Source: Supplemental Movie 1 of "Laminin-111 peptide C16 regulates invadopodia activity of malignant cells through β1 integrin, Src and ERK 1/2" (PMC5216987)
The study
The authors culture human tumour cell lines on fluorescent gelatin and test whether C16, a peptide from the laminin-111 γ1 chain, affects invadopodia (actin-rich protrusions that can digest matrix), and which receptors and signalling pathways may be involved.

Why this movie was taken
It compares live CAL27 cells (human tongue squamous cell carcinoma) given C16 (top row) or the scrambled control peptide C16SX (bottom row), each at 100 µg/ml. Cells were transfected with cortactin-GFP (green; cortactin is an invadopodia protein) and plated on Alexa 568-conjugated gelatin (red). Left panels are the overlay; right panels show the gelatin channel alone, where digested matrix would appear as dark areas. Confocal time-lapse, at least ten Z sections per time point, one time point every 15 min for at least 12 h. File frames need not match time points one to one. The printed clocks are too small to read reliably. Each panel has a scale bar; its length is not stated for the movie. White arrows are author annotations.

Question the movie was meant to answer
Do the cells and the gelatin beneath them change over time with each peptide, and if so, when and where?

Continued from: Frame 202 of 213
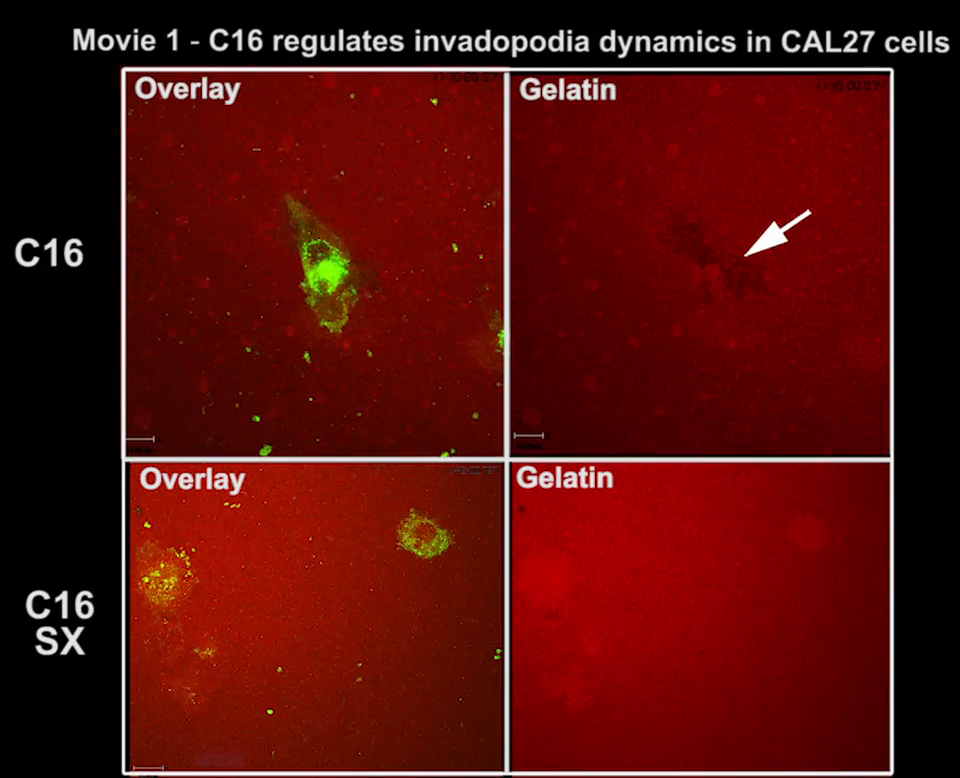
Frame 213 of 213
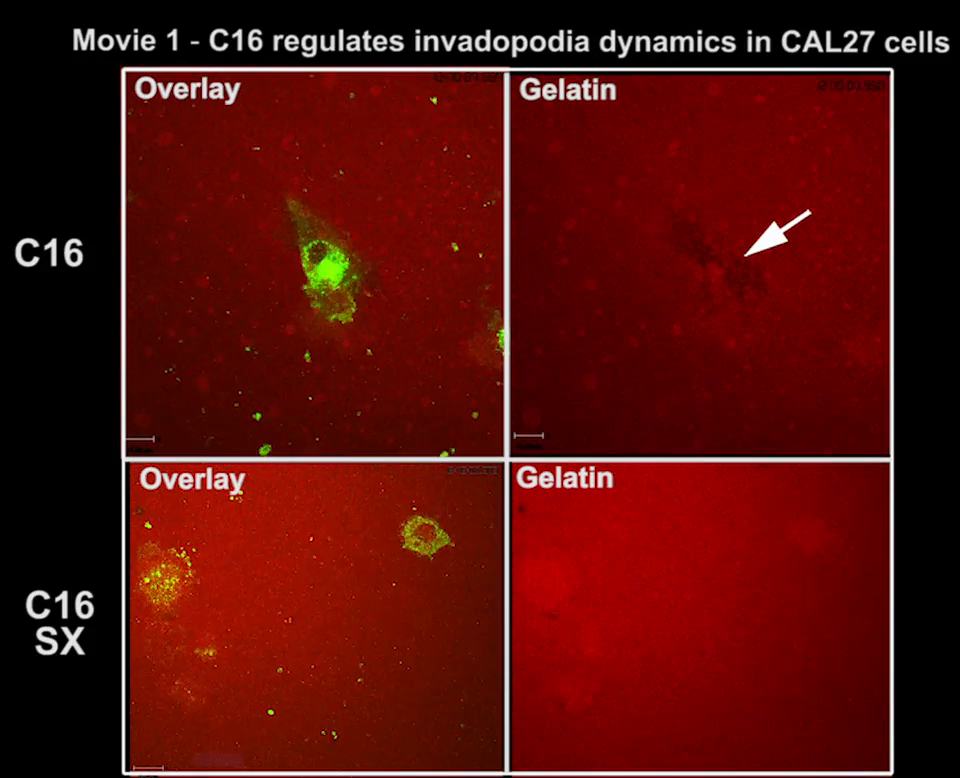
The C16-treated cell ends the movie still rebuilding its lower edge, above a matrix defect that has not been erased. The tapered lobe becomes slightly shorter and blunter with a cortactin-rich, ragged rim, so the last extension was partly withdrawn, while the upper tip holds. Faint cortactin again marks the flank sheet. The dense pool stays beside a cleaner central gap, with no sign that the cell is disassembling its cortactin structures.

The upper gelatin arm and lower patch remain in place, with the pale spot under the pool between them. Neither has deepened beyond the layer's flicker, so the defect is lasting but no further digestion is shown here.

The filled control cell draws its margin into a point around an open gap, and its neighbours change little, without comparable gelatin loss; the small fleck beside the larger cell is still there but has not grown. Overall, growing and lasting matrix loss, probably invadopodial proteolysis, appears only beneath the C16-treated cell. This fits a peptide effect, but one cell cannot establish it, and no individual cortactin punctum was tied to a digestion site.

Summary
Carcinoma cells remodel matrix with invadopodia, where cortactin stabilises branched actin and, in other tumour cells, also associates with endosomes that carry MT1-MMP [PMC4847008]. The printed clock, enlarged, gives one time point every 15 min for 12 h 15 min. At the start, cortactin was already clustered, but neither gelatin layer had visible loss. Over the first 3 h the C16-treated cell migrated most of its own diameter. Faint flecks appeared in the gelatin under its rear half at about 2 h (frame 36) and were distinct by 3 h (frame 56). They merged into an oblique band by 6 h (frame 104), which lengthened under the upper body by 6.5 h (frame 114) and became a branched patch with an upper arm by about 8 h (frames 138–145). Net growth slowed near 10 h. The patch stayed in place as the cell uncovered part of it (frame 159) and persisted to the end. The cell meanwhile elongated, built and withdrew protrusions, and gathered cortactin beside its probable nucleus. With scrambled peptide, the filled cell kept reshaping and the small cell rearranged a fading signal, while the larger cell's puncta faded early and then held a nearly fixed arrangement; none left a comparable mark. Local proteolysis is the likeliest explanation for the loss, though traction could have torn the gelatin.

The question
The movie answers this partly. Cells changed with both peptides, but only the C16-treated cell left growing, lasting gelatin loss. It was absent at frame 1, faint at frame 36, distinct by frame 56, clearer by frame 114 and still present at frames 170 and 213, under the lower body, flank and upper part of the cell. Control gelatin showed soft bright patches and one small fleck beside the larger cell, which was visible within the first hour and persisted without growing. The movie does not establish a peptide effect: one C16-treated cell stayed fully in view, the rows differ in brightness and texture, and neither protease activity nor a cortactin punctum matched to a digestion site was shown.

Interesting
1. Total cortactin-GFP in the C16-treated cell rose roughly fivefold, steadily from about 2 h, and from about 6 h condensed beside the probable nucleus, while the filled and small control cells dimmed. This could be an endosomal pool supplying proteases, ventral actin or rising transgene expression. The brightening is clear, its meaning uncertain. Co-imaging MT1-MMP, Rab7 and F-actin, with Z-resolved intensity, would separate these.

2. The C16-treated cell kept its upper tip nearly fixed while its body moved away (frames 170–176), and part of the defect lay along that axis. Adhesion there might guide digestion, or traction might tear gelatin. I am moderately sure of the anchoring, not the link. Labelled paxillin, traction microscopy, and MMP and myosin inhibitors would test it.

3. Bright signal in the gelatin channel appears over cells. Control cells had patches by 15 min that were not evident at frame 1 when GFP was strong, and the C16 neighbour at the field's edge has one too, so they are not specific to the scrambled peptide. In the C16-treated cell, gelatin paled where the dense cortactin pool arrived and darkened where it left (frames 162–213), so the pool probably masks some loss. Uptake of gelatin, bleed-through or focus could explain these signals. That the paling follows the pool is fairly clear; the cause is not. Z-stacks, endosome markers and single-label controls would help.

